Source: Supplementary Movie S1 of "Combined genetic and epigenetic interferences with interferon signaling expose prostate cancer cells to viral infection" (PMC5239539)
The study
The authors use LNCaP cells, a human prostate cancer line, and two RNA viruses to ask how interferon signalling and epigenetic silencing relate to viral infection. They compare cultures with or without interferon alpha and drugs that inhibit DNA methylation or histone deacetylation.

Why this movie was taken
It belongs to a set of eight, one per treatment, all filmed with the same exposures. From the file order this is probably the untreated, infected culture; the frames carry no treatment label, so the interferon-alpha-only culture (S2) cannot be excluded. Semi-confluent cells were given human metapneumovirus engineered to express GFP (hMPV-GFP, 0.5 infectious units per cell) and filmed live at 37°C. Single panel: phase contrast/bright field in grey, with GFP fluorescence overlaid in green; GFP reports viral gene expression in a cell. The stated interval is 10 min per frame; the printed clock runs from 00:00:00 to 24:40:00 (read as h:min:s). Scale bar 100 µm.

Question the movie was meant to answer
Does GFP signal appear in the cells, and if so when, in which cells, and how does it change over time?

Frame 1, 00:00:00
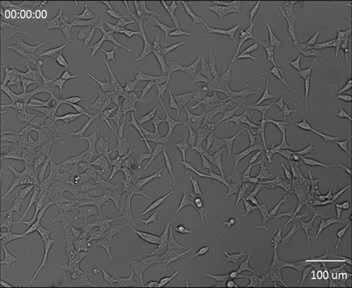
These are LNCaP prostate cancer cells, an adherent line growing as a semi-confluent network, at the start of filming with human metapneumovirus. They look healthy and well attached: most are flattened spindles or polygons with tapering processes that touch neighbours and leave open gaps. A few compact, phase-bright cells have rounded up; they could be dividing, poorly attached or dying, and one frame cannot tell which.

hMPV is a negative-strand RNA virus. From other work, it binds the cell surface, fuses through its F protein and releases a genome already packaged with its polymerase, which transcribes viral genes in the cytoplasm. GFP is carried as an extra gene, so a cell should glow only once that polymerase is working and enough GFP has been made and matured. At 0.5 infectious units per cell, random delivery would initially infect roughly 40% of cells at most, leaving others available for spread.

Normally, interferon signals through JAK kinases and STATs to switch on antiviral genes. LNCaP cells are reported to have lost JAK1 through mutation as well as silencing, which makes them respond poorly to interferon [PMC5797546], so that brake is probably weak here. The movie tests whether viral expression takes hold.

For now no cell shows detectable GFP, which means expression is absent or below detection, not that virus has failed to enter.

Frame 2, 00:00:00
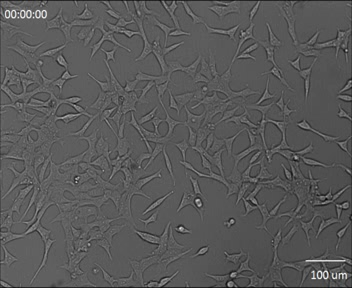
The LNCaP cells are at the same moment as before: the clock still reads 00:00:00, and every cell body, process and rounded cell keeps its place and shape, so no biological time has passed. This stillness therefore says nothing about how motile the cells are or whether the rounded ones are dividing or dying.

GFP remains undetectable in all cells, but this is the same time point seen again, not further evidence of a delay in viral expression. Any virus that has already entered would still have to transcribe its genes and build up enough mature GFP to be seen, so the dark culture remains compatible with early infection as well as with no infection.

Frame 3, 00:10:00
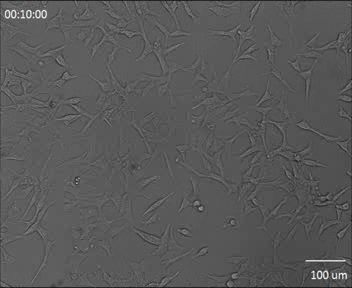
One rounded LNCaP cell in the open gap below the centre has probably just divided. The single bright, elongated body seen ten minutes ago is now two smaller, touching round bodies. That speed fits anaphase and cytokinesis, in which the spindle separates the chromosomes and an actomyosin ring pinches the cell in two. Large-scale blebbing of a dying cell could look similar, and daughters that later flatten and reattach would settle it. If this is division, at least some rounded cells are mitotic and the culture is still cycling; the others remain unresolved.

Most spread cells keep their positions and contacts, as expected of adherent cells over ten minutes. The fainter outlines in crowded areas are a compression effect, not cell loss.

No cell shows GFP. Ten minutes is probably too short for newly entered virus to transcribe its genes and accumulate mature GFP, so this does not show that infection is blocked.

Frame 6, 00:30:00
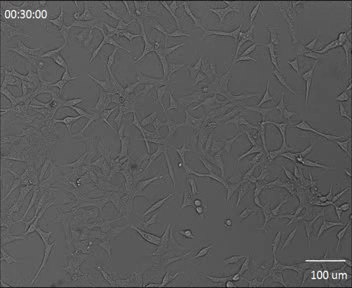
The LNCaP culture is still behaving like a cycling, adherent population. The probable daughter pair in the open gap has stayed as two smooth, similar-sized, touching spheres for twenty minutes, without fragmenting or continuing to bleb. This strengthens the case for division, although neither has flattened yet. Newly divided cells usually need time to rebuild focal adhesions and respread, so roundness this soon is expected.

A nearby spindle-shaped cell has drawn its body into a brighter, thicker mound while keeping tapered ends. It may be entering mitosis, when cells loosen adhesions, stiffen the actin cortex and swell slightly, but simple retraction or early detachment would look the same. The isolated round cell remains compact and undivided, so its state is unresolved.

Most neighbours hold their contacts and only adjust their processes. No GFP is detectable at thirty minutes, which is still compatible with virus entering or beginning transcription unseen.

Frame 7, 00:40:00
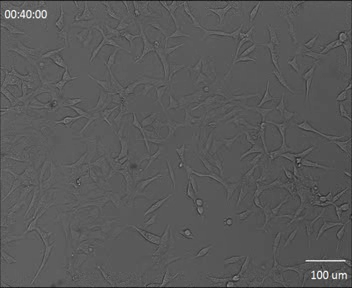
The two probable daughter cells in the open gap seem to be starting to reattach. Both were smooth spheres ten minutes ago; now the lower one tapers to a point on its free side and the upper one is less evenly round, while they still touch. This suits early respreading after division, when cortical tension falls and new adhesions let actin push the edge outward, and it makes death by blebbing less likely. Flattening is still to come.

The nearby mounded cell remains bright and compact with short tails, without dividing. A spread cell at the left of the network has thickened into a brighter oval body between its processes, perhaps entering mitosis, though simple retraction would look similar. The isolated round cell has small knobs along one side, possibly blebs; that leans toward stress or death, but attached debris is possible.

The network otherwise holds, and no cell shows GFP at forty minutes, so these shape changes cannot be attributed to viral gene expression.

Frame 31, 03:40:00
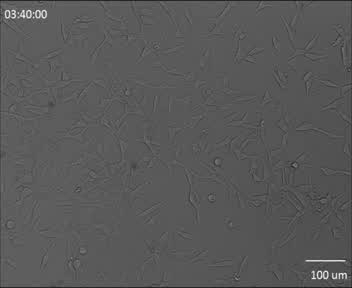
The LNCaP culture is still cycling and moving with no sign of viral expression: at 3 h 40 min no cell shows detectable GFP, which fits an early phase of viral transcription below detection but equally fits no infection.

The probable daughter pair lost its two-sphere form between about 1 h and 1 h 40 min, and its place is now occupied by tapered, spread cells in line with a neighbour. This respreading makes division the best reading. The mounded cell nearby rounded further, then flattened by about 2 h 40 min without a clear division. The knobbed isolated cell became irregular and shrunken, which favours death.

Several other cells are now smooth spheres. One to the right of centre has stayed round and undivided for about two hours, long enough to suggest delayed mitosis or detachment. Without GFP, neither can be tied to viral gene expression. Compression blocks thin the network in this frame, so it gives no evidence of cell loss.

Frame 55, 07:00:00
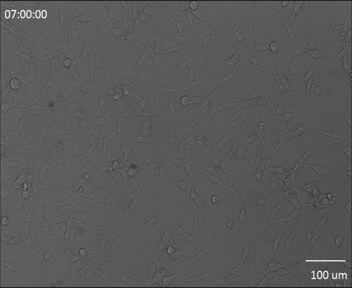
The LNCaP culture is still dividing at seven hours, while a few cells are probably dying, and no cell yet shows detectable GFP. Of the two smooth spheres to the right of centre, the upper became a touching pair by 4 h 20 min and had respread by 5 h 20 min, so division is the best reading. A second case is close by: a spread cell next to the spindle below rounds into a large sphere by 4 h 30 min, becomes two small round bodies at 5 h 20 min and flattens again within the next hour, which is probably a whole mitosis. The lower sphere has stayed round and undivided since 3 h 40 min, so arrested mitosis or poor attachment remains possible.

More large, smooth spheres have appeared across the network, probably cells entering mitosis, although a stress response could look the same. By contrast, a compact, phase-bright cell at a junction of processes on the right broke into knobs at about 5 h and has shrunk to a small remnant, which suggests apoptotic blebbing.

Without GFP, this turnover cannot be assigned to infection. Hidden early transcription remains possible: hMPV replicates slowly in other cell lines, and reporter signal commonly lags entry by many hours.

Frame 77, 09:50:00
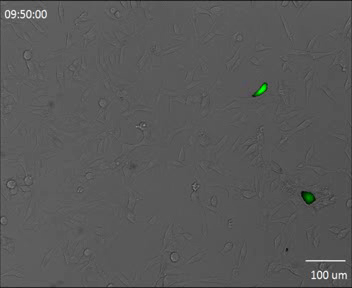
Viral gene expression has become detectable: hMPV polymerase is evidently transcribing in at least two LNCaP cells. A spindle-shaped cell above and right of centre first crosses detection at 8 h 10 min and is strongly GFP-positive by 9 h. A second, polygonal cell, beside the crowded group on the right, appears at 9 h 10 min and fills with GFP within 30 minutes. GFP probably built up unseen beforehand; the overlay's cutoff, which renders the faintest signal dark, exaggerates the abruptness. A similar dark speck at lower right may be a third cell starting.

The two cells lie roughly 300 µm apart and light up about an hour apart, which suits independent first-round infections with different lags better than spread between them. Both remain attached, so expression has not yet visibly harmed them. Neighbours are dark, whether uninfected, slower or restricting the virus.

Right of centre, two GFP-dark rounded cells meet different fates. The long-rounded sphere turns irregular at 7 h 50 min and now seems replaced by a flattened cell, making permanent arrest less likely. A neighbour that rounded at about 7 h 10 min breaks into knobs at 8 h and stays knobbly and shrunken, which suggests apoptosis, perhaps after failed mitosis.

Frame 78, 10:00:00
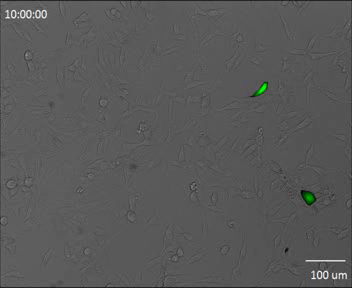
Viral gene expression continues in the two LNCaP cells already making GFP. The polygonal cell is visibly accumulating reporter: its summed GFP signal rises by roughly 40% in ten minutes, as expected while viral transcripts are being made and translated. The spindle cell is at the display's ceiling, so any further rise in its body is hidden; GFP marks slightly more of its thin trailing process, as soluble reporter filling thinner cytoplasm would, although slight process extension would look the same. Both cells remain spread and attached, so viral expression still has no visible cost.

The speck at lower right has persisted and lengthened slightly, which strengthens the case for a third cell nearing detection. A new, smaller speck in the chain of cells beside the polygonal GFP-positive cell may be a fourth; one frame cannot confirm it. If real, it could be another slow first-round infection or local spread.

Elsewhere, a large GFP-negative sphere below the centre has become two smaller touching spheres, probably through cytokinesis. The culture therefore seems to keep dividing alongside infection.

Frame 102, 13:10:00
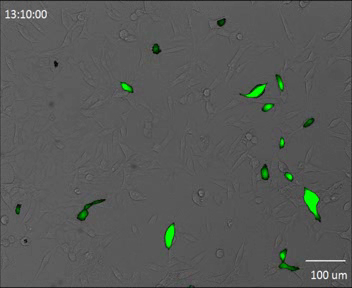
HMPV expression is now switching on across the LNCaP culture as a wave of separate starts: clear GFP-positive cells rise from two to about 17, with many appearing between 11:00 and 12:00. The suspected third and fourth cells are confirmed.

These scattered cells light up at most five hours after the first, whereas that cell itself took eight hours to become visible. Staggered first-round infection therefore fits better than release and reinfection, although direct cell-to-cell transfer, known for hMPV in bronchial cells [PMC5040343], could contribute to the cluster on the right. Touching positive pairs could be neighbours infected separately or daughters of one infected cell.

Output differs between cells. The spindle below centre goes from threshold at 10:20 to strong GFP by 12:00, while a cell up and left of centre starts ten minutes later but stays dim. Polymerase or genome dose, cell state or partial restriction could explain this.

The polygonal cell extends a process and, like most positive cells, stays attached. Most cells remain GFP-dark.

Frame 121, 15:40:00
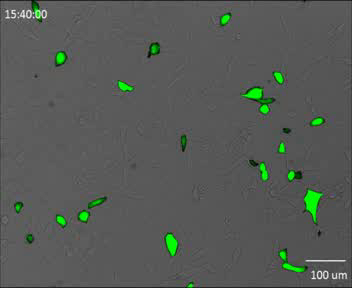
The hMPV-infected population is still growing, from about 17 to roughly 28 GFP-positive cells, and none has clearly lost its signal. Cells already expressing are accumulating reporter: the one at upper left goes from a speck to strong GFP in about two hours, while the slow cell above and left of centre remains comparatively dim, so output still differs between cells.

Some new starts are isolated, fitting slow first-round infections. Several others, from about 14:20 onward, sit against or close to strong expressers, including one that appears beside the first spindle at 14:40. Some six hours after the first GFP, that makes local spread more plausible than before, though crowding or chance could also place them there.

Right of centre, a GFP-positive cell rounds into a smooth sphere by 13:40, puts out a protrusion and is two touching, rounded lobes by 14:30. It probably divided while infected, but respreading or an overlapping neighbour is possible. Rounding alone could raise its apparent brightness by thickening the cell. The spindle below centre shortens between 14:20 and 15:00, perhaps loosening adhesion, while the polygonal cell stays spread, so expression has no uniform visible damage.

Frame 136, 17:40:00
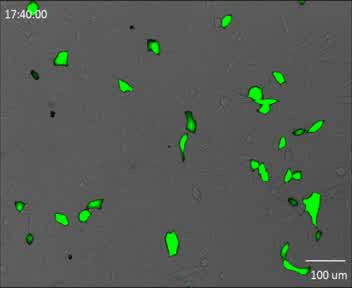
Already infected LNCaP cells are now adding more signal than new cells are, as viral transcripts keep producing stable GFP: clear positives rise only to the low thirties, while most dim cells of two hours ago brighten. The slow cell above and left of centre is now much stronger, so it was probably delayed rather than durably restricting the virus.

New starts have mixed contexts. Two flank the polygonal cell: the speck beneath it becomes a dim cell by about 16:20, and one beside it appears by 17:00, seven to eight hours after the polygonal cell lit up, long enough to allow local spread. Another appears between 16:20 and 16:40 above the central spindle, which was itself still dim at 15:40; transmission from that spindle is less likely, and separate infection fits better. Three faint, isolated specks, if cells, would be late starters.

The first GFP-positive spindle cell withdraws its tapered process and rounds between 16:40 and 17:40, perhaps by loosening adhesion, entering mitosis or showing early viral damage. The polygonal cell stays spread, and most neighbours remain GFP-dark.

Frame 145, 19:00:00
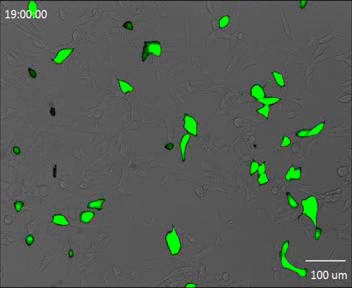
Viral transcription is still starting in new LNCaP cells while established infections build up more GFP, bringing clear positives to the high thirties. Two of the three faint isolated specks, and another beside the central pair, have grown into dim GFP-positive cells, confirming them as late starters; the third remains near threshold. On the left, a cell more than 100 µm from clear positives crosses detection around 18:20 and is distinctly GFP-positive by 18:40. Such isolated starts fit slow first-round infection, but nine hours after the first GFP, released virus could also have reached them.

A dim area grows beside the positive cell above and left of centre from 18:00. It is probably a neighbour switching on, although a spreading process of the same cell is possible.

The upper central spindle and the cell beside the polygonal one brighten. The first GFP-positive cell stays round without dividing, making mitosis less likely, but it shows no fragmentation or signal loss. Infection still has no widespread visible toxicity.

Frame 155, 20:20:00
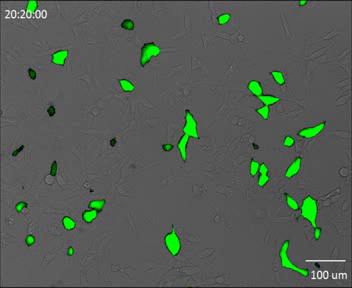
An infected LNCaP cell has probably divided. The isolated GFP-positive cell on the left, a compact sphere until at least 19:20, is two small, dimmer bodies by 19:40; these then elongate and join into one narrow shape by 20:20, as respreading daughters in contact could. Splitting the reporter and thinning the cytoplasm would explain the dimming, though blebbing or retraction remains possible. If so, mitotic rounding may have helped lift this cell over detection at 18:20, and viral expression does not prevent every cell from cycling.

Three touching pairs in the right half lose the visible border between partners from about 19:00 to 20:20, each ending as one smooth bright outline. Close contact hidden by saturated GFP is the simpler explanation, because each dimmer partner had brightened gradually beforehand; fusion through viral F protein is possible but unproven.

Viral transcription keeps starting elsewhere. An isolated dim cell left of the central pair emerges between about 19:40 and 20:20, while new specks lie close to strong expressers at lower left and lower right, so slow first-round infection and local spread both remain plausible.

The first GFP-positive cell stays intact, and visible toxicity is still limited.

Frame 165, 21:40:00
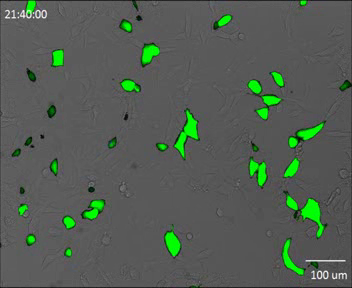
The two bodies at the left of the network are now well-separated, similarly dim GFP-positive cells; they part by about 21:00 and remain apart, which strengthens the case that an infected LNCaP cell divided and its daughters moved away.

Viral transcription is still starting elsewhere, bringing GFP-positive cells to the low forties. A cell at the right edge crosses detection by 21:00 and is clearly dim-positive at 21:40, over 100 µm from other positives, though a thin process seems to run toward the nearest one. Faint signals grow against strong expressers at upper right and beside the polygonal cell, keeping local spread plausible. Another cell, up and left of centre, gains a dim tail by 21:00 that becomes a bright attached lobe, either a positive neighbour or its own protrusion.

Beneath a touching positive pair on the right, a GFP-dark cell becomes knobbly by 21:40. This may be apoptotic blebbing, but one frame cannot link it to infection. Strong expressers remain largely intact.

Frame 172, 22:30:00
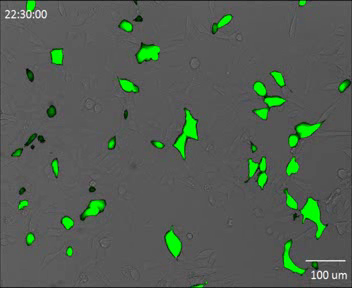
Infected LNCaP cells are mainly building up reporter, with few new starts. The isolated cell at the right edge goes from dim to strong GFP in 50 minutes, confirming active viral transcription there. Beside the two separated daughters at the left, a speck grows into a dim cell. At upper right, the faint body is now pinched off from its bright partner, so it is probably a separate infected neighbour, consistent with local spread but not proof of it. The attached lobe up and left of centre is drawn into one tapered outline but stays dimmer than its partner, so a neighbour and a protrusion both remain possible.

Right of centre, one elongated strong expresser becomes two bodies between 22:00 and 22:20, and they stay distinct. This is the cell that rounded at 13:40 and has been two-lobed since 14:30, so the bodies are probably daughters of that earlier division moving apart, although two overlapping cells sliding apart would look the same.

The knobbly GFP-dark cell shrinks to a faint remnant by 22:30, strengthening death or detachment, though not its link to infection. Strong expressers show no widespread loss.

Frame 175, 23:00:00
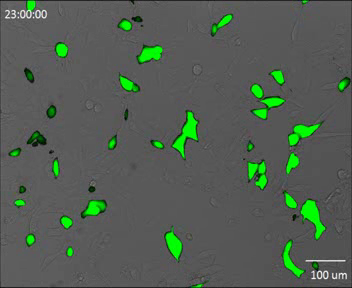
Established infections keep building reporter while infected LNCaP cells still remodel their adhesions, with few new starts. The strong expresser at upper left, angular at 22:30, begins drawing in by 22:40 and is a compact sphere by 23:00, with fine lines radiating from it, probably retraction fibres left as it pulled off its old attachment sites. Mitotic rounding fits, but virus-induced loosening would look the same; only division or respreading would separate them.

At upper right, the small partner of the bright cell gains GFP, supporting its own viral transcription. The late starter beside the left daughters spreads into contact with the nearer one, and a faint speck close by strengthens. Other tiny specks near positive cells could be process tips rather than new infections.

Right of centre, the two recently parted bodies touch again by 22:40, as motile sister cells or neighbours could. Up and left of centre, the attached lobe is again a distinct, dimmer body, which favours a neighbour over a protrusion.

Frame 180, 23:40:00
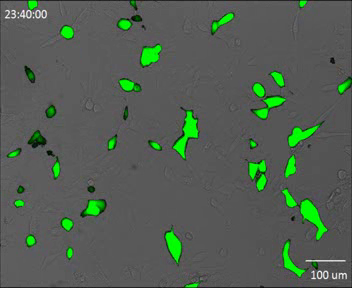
The rounded strong expresser at upper left has given up much of its anchorage but is still tethered. It stays a smooth, undivided sphere and moves about 45 µm in 40 minutes, mostly after 23:20, with thin processes stretched on opposite sides of it. Mitotic cells are usually held in place by retraction fibres, so this travel leans toward weakened adhesion, with tension in the remaining tethers perhaps doing the pulling, whether or not virus caused it. Mitosis is still possible, and the intact GFP signal argues against lysis.

Late starts continue: a speck emerges by 23:20 in the gap at upper right, more than 50 µm from the nearest positive cell, and may be a new infection if it is a cell. At the top edge, a dim positive cell comes further into view, through movement, reporter build-up or both.

Other infected cells still reshape. The central spindle shows a thin upper process, and the polygonal cell and its neighbour press into a nearly continuous outline. The body beside the expresser up and left of centre stays distinct, favouring a separate neighbour. Most strong expressers remain attached and intact.

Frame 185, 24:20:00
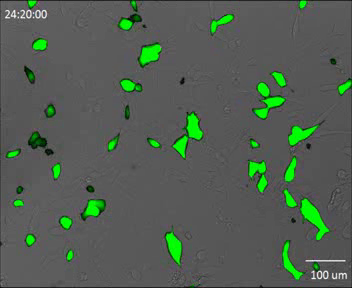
The rounded strong expresser at upper left is moved abruptly, probably by recoil along a remaining tether. It stays put until about 24:00 with a thin process running to one side, then by 24:20 lies some 70 µm away, at the place where that process had ended, still smooth and strongly GFP-positive. That is far faster than an adherent epithelial cell usually crawls. Release of the other attachments and elastic pull by the last one would explain it, so most of its grip on the substrate has probably gone, though not necessarily all. This makes mitosis less likely. The retained reporter shows that its membrane still holds GFP, not that the cell will survive, and viral toxicity remains only one possible cause.

Viral transcription still starts late elsewhere. The speck in the upper-right gap has filled with dim GFP, supporting a new infected cell. Another emerges by 23:50 roughly 80 µm above the central spindle, near threshold. At the left, the late starter beside the daughter cell has gained GFP.

The central spindle withdraws its thin upper process by about 24:00 and broadens, yet remains attached, as do most strong expressers. The positive cell at the bottom edge nearly leaves view, so its shrinking signal does not show loss of expression.

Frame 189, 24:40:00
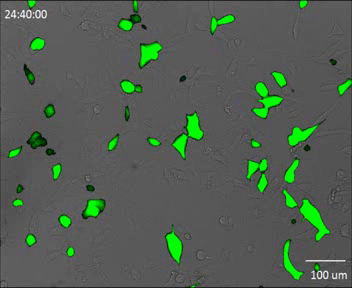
Late infections are still reaching detectable viral expression as filming ends. The speck above the central spindle fills out and turns faintly GFP-positive, as do two on the right: one beneath a strong expresser, the other near the large elongated cell. The late starter beside the left daughter also gains GFP, so these specks are probably infected cells, not debris.

In the right-hand cluster, two broadly joined strong expressers narrow to a thin contact while one draws out a tapered end; they look like distinct, motile cells still attached. The round upper-left expresser shifts only a few micrometres and looks slightly angular, so it may be held by its remaining tether or beginning to reattach.

Overall, hMPV expression appeared after about eight hours, started asynchronously and reached roughly fifty cells, with most signals rising or persisting. Many neighbours remain dark, and strong expression has not yet caused widespread lysis, which agrees with a report that this virus infects LNCaP cells without extensive death within 48 hours [PMC5797546]. Without a labelled comparison culture, this cannot show how much weak interferon signalling contributed.

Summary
HMPV enters LNCaP cells, and its polymerase transcribes viral genes in the cytoplasm. GFP shows which cells have accumulated enough viral product to detect. The culture began as a spread, adherent network that kept cycling, with probable divisions from 00:10. No GFP was detectable until a spindle-shaped cell crossed threshold at about 08:10, followed by a polygonal cell at 09:10. Separate starts then raised GFP-positive cells to about 17 at 13:10, 28 at 15:40 and the high thirties at 19:00, and to roughly fifty by 24:40. Early starts were scattered, fitting slow first-round infections; many later ones lay near strong expressers, where local spread is plausible but unproven. Most cells brightened or stayed strongly positive once on, as expected from continued transcription and stable GFP. Some rounded, moved or probably divided, and a few GFP-dark cells probably died, some before any GFP was visible. Most strong expressers remained attached and intact, with no widespread lysis, in line with the limited death reported for this virus in LNCaP cells [PMC5797546]. Many neighbours never became detectably positive.

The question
The movie clearly answers when and in which cells GFP appears: none is detectable at 00:00 or 03:40, or at 07:00. The first starts come at about 08:10, and strong expressers are scattered at 15:40. At 21:40 and 24:40 there are more positive cells, and most earlier ones persist. Isolated and crowded cells both express, so no obvious position or shape predicts infection. The way expression grows is answered only partly: saturated overlay hides further increases in bright cells, and a cutoff obscures faint onset. First-round infection cannot be separated from spread. Four other cultures of the set also become GFP-positive in scattered cells, ending with signal over about 2 to 16% of the field against 7% here. The next file, probably interferon alpha alone, ends highest, so if that order holds interferon did not stop expression there. Unlabelled treatments, different cell densities and different printed scale bars prevent a firm ranking, so interferon's role stays open.

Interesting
First, expression seems restricted to a minority, about fifty cells against roughly 200 in the opening frame and probably below the roughly 40% expected from the dose, although LNCaP cells lack working JAK1 [PMC5797546]. Poor entry, a titre measured on another cell line, or other defences could explain this. Confidence is moderate, because late phase contrast is too poor to count dark cells. Nuclear counts, viral RNA FISH and a dose series would test it.

Second, three touching pairs on the right lose their visible border by 20:20, and the polygonal cell and its neighbour later end in one nearly continuous outline. This could be F-protein-driven fusion, but confidence is low: saturated GFP hides borders, another joined pair later narrowed to a thin contact, and hMPV formed no syncytia in Vero cells, only focal rounding and detachment [PMC3590193]. Nuclear and membrane labels, or mixing two differently labelled populations, would decide.

Third, infected cells probably divide. One at the left split between 19:20 and 19:40, and its two dim positive daughters had parted by 21:00; another right of centre rounded at 13:40, was two-lobed by 14:30 and separated into two bodies by 22:20. Infection may therefore expand through division without reinfection. Confidence is moderate. A histone reporter with lineage tracking, plus a fusion-blocking antibody added after entry, would separate inheritance from spread.

